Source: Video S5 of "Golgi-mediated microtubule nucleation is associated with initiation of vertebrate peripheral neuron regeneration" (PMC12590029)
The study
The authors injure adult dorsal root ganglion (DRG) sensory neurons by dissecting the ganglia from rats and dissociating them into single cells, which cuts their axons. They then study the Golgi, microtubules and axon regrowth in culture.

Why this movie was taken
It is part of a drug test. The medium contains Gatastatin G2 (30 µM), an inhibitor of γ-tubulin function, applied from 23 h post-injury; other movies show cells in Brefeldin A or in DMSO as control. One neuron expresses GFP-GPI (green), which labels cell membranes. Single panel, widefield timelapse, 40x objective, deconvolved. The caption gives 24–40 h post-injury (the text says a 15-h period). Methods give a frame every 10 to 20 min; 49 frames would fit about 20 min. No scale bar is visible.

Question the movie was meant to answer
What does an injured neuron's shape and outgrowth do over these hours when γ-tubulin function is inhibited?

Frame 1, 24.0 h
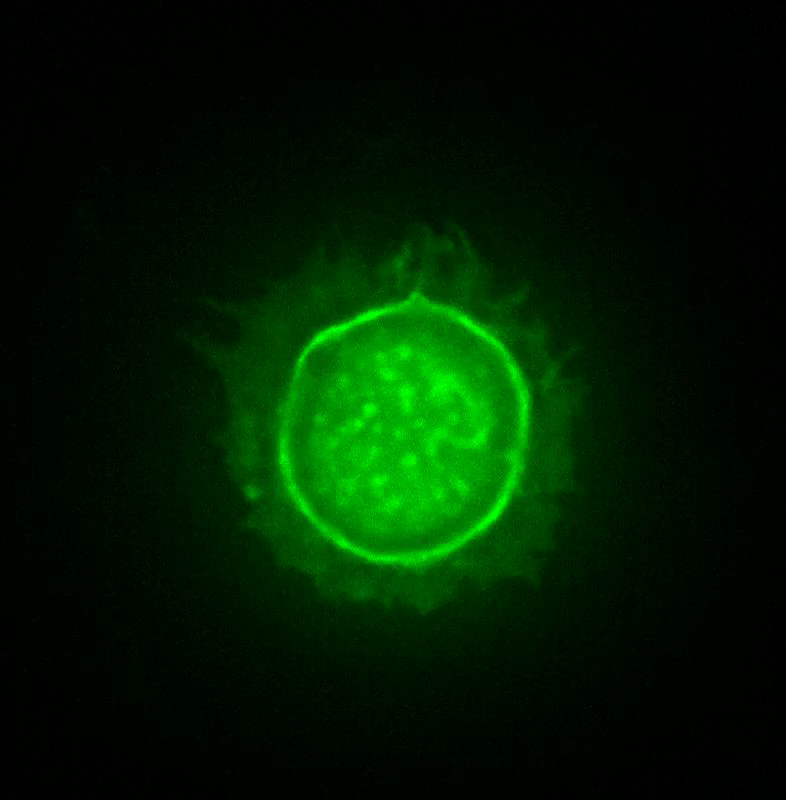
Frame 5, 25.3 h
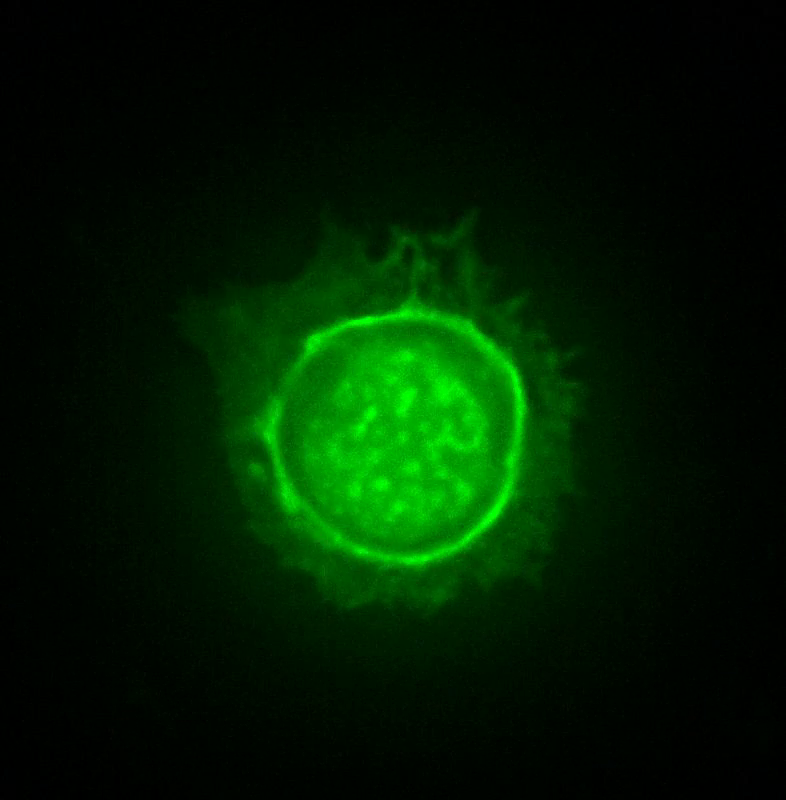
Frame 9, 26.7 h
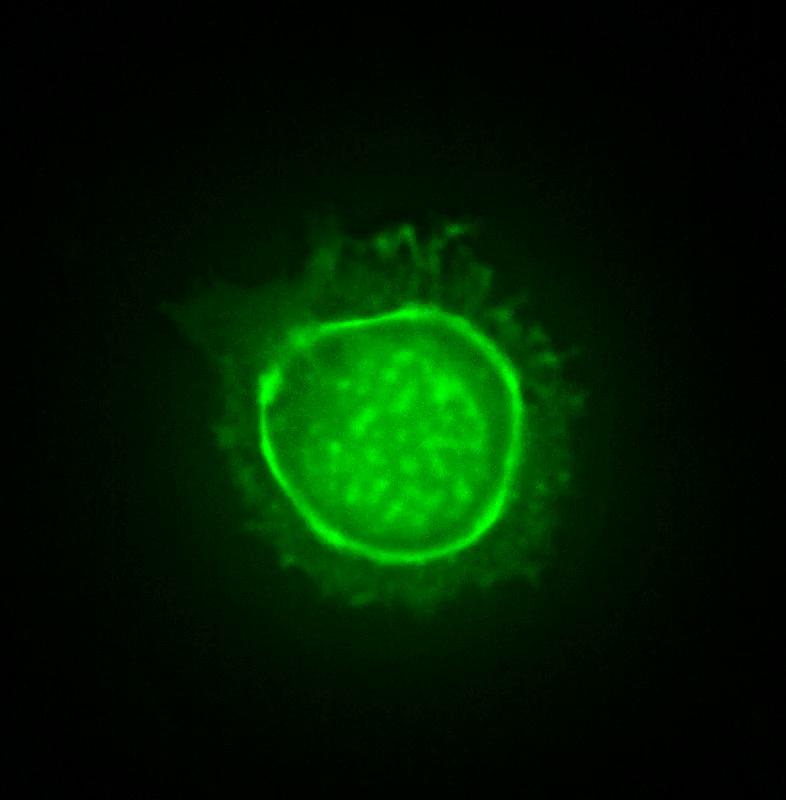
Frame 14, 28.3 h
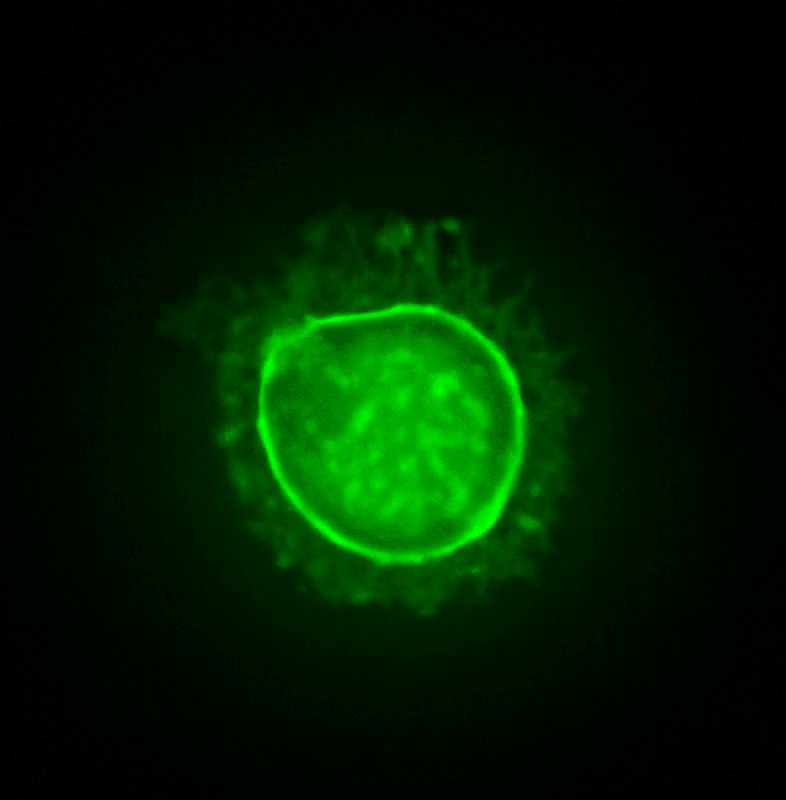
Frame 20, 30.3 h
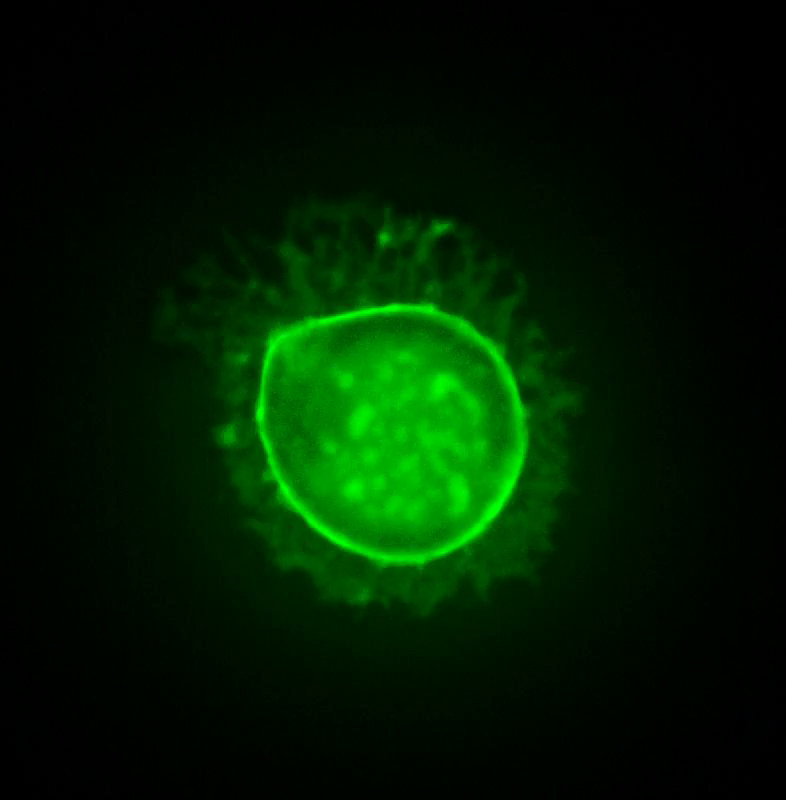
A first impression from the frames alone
Internal membranes coarsen in place: many small puncta and a curved ribbon become fewer, larger, rounder bodies. Seen: at 24.0 h the soma holds many small puncta and a curved ribbon. By about 36 h mainly a few large bodies remain, at sites already occupied by puncta or by the end of the ribbon. The ribbon's curve fades while its upper end stays as the brightest body, and a neighbouring pair of puncta becomes a streak, then a bent element, then a compact cap. Established: microtubule loss usually scatters the Golgi into small stacks, and GFP-GPI marks both secretory and endocytic membranes. Inference: this is opposite to simple Golgi dispersal. Local fusion or condensation, or growth of endosomes or lysosomes, would fit better. It could be an effect of the drug, of recovery from injury, or of stress from imaging. Slight softening of focus would blur small spots and explain part of the loss.

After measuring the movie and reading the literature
Inner membrane spots become fewer and larger
In one injured nerve cell (1 of 1 filmed) treated with a γ-tubulin blocker, about fifty small membrane spots inside the cell body gave way over 16 hours to about twenty larger ones spread over the same area, a change that a general loss of focus does not fully explain and whose cause is untested.

First, what could not be tested: there is one Gatastatin cell, no organelle marker, no z-stack and no usable control. Cause and organelle identity are therefore open.

What is seen is clear. An injured sensory neuron kept for 16 h with the γ-tubulin inhibitor does not grow an axon, but its interior changes. At 24 h the soma holds about fifty small GFP-GPI-positive puncta and a curved ribbon; at 40 h about twenty larger, rounder bodies. The count falls steadily from 49 to 22, at every threshold tried, and median fitted width grows from 10 to 15 pixels.

The serious objection is focus. Blurring early frames until their fine texture matches the late ones removes about half as many puncta as were lost, so the whole drop should not be taken at face value. Lamella spots also widen modestly. But such blur would widen the sharpest parts of the membrane ring from about 7 to 11 pixels, and they end at 7.35; it would also lower coarse contrast, which instead rises by a third. A slow depth change of the bodies relative to the ring remains possible.

The fate of the small bodies is less clear than the reader implied. The left pair becomes a streak, then a cap; the ribbon's upper end persists; two lower bodies gain signal. But puncta end near surviving bodies no more often than chance (48 of 85, 56%, against 55%), late bodies lie hardly nearer early puncta than random points, and total body area and contrast fall. Fusion is not shown; growth of some and fading of others is enough. The bodies do not gather centrally.

The source paper offers an ordinary context. The Golgi fragments after injury, then compacts, and at 40 h Gatastatin cells average 63 GM130 components, against 39 in DMSO and 184 in BFA. 'Opposite to dispersal' is thus roughly what the authors report in fixed cells, though they place most compaction before 24 h. They argue the drug spares existing microtubules, and HeLa cells kept a normal-looking network under parent gatastatin. The live coarsening itself is not described; Fig. 4E renders the interior black.

Drug specificity is unsupported: the DMSO soma's crude count also falls, 36 to 16, and the other controls are saturated, noisy or diffuse. GFP-GPI cannot separate Golgi from endosomes, and GPI cargo expands recycling endosomes in HeLa cells. My judgement: a real but unidentified membrane rearrangement in one cell, perhaps continued Golgi consolidation or endosomal growth, of modest interest until repeated with markers.

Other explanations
Identity/optics alternatives to the Golgi guess:
1. Endosome/lysosome growth or GFP-GPI accumulation (about 30%). For: rounded late bodies, two sites gaining 4-8 fold; GPI-anchored cargo expands Golgi-associated recycling endosomes in HeLa (PMC13408501). Against: ribbon end and left streak look like pre-existing Golgi-like elements; total body contrast does not rise. Not excluded without markers.
2. Focus or depth change as main cause (about 20%). For: blur alone could take about half of the peaks, lamella spots widen, and bodies may sit at another depth from the ring. Against: ring width unchanged by the end, coarse contrast rises, 35 peaks remain after matched blur.
Mechanism and cause, a separate axis:
3. Fusion: tested, not supported. Of 85 endings of tracks lasting at least 4 frames, 48 (56%) were within 14 px of another peak against 55% by chance. Fading is equally compatible. Tracking is weak: 5 of 49 early tracks reach f25.
4. Specific effect of γ-tubulin inhibition (about 15%): one treated cell, and the DMSO cell's crude count also falls.
5. Phototoxicity or poor cell health: cannot be tested; no unilluminated cell.

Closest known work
Nearest: PMC12590029 (source, opened). Same cell type and drug; fixed-cell GM130 compaction after injury and compacted Golgi under Gatastatin at 40 h. Differs: endpoints, cis-Golgi marker. Left as new: only the live, in-place coarsening of unlabelled GFP-GPI bodies in one cell, without inward gathering.
PMC13408501 (opened, passages): GPI-anchored cargo in HeLa Golgi-associated recycling endosomes that expand and mature, including with microtubules disrupted; no γ-tubulin inhibitor, no injury.
PMC4640066 (opened, passages): gatastatin at 100 µM did not obviously change the HeLa interphase microtubule network at 2.5 h; no Golgi observation in the passages returned. It is the parent compound, not G2, and not a neuron.
PMC3246457 (search result only, not opened): Golgi reorganisation in muscle cells despite disturbed microtubules; a lead only.

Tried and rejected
General defocus as the only cause; saturation, duplicate frames or a sudden jump (1, 17); noise as the only cause (17); inward gathering (39: none); merging above chance (23: none shown); growth at previously occupied sites (23: no better than random); controls as a clean comparison (25: saturated, noisy or moving). µm conversion abandoned: soma about 15 µm by the Fig. 4E bar (33) but about 41 µm if a video pixel were an assumed 6.5 µm camera pixel at 40x.

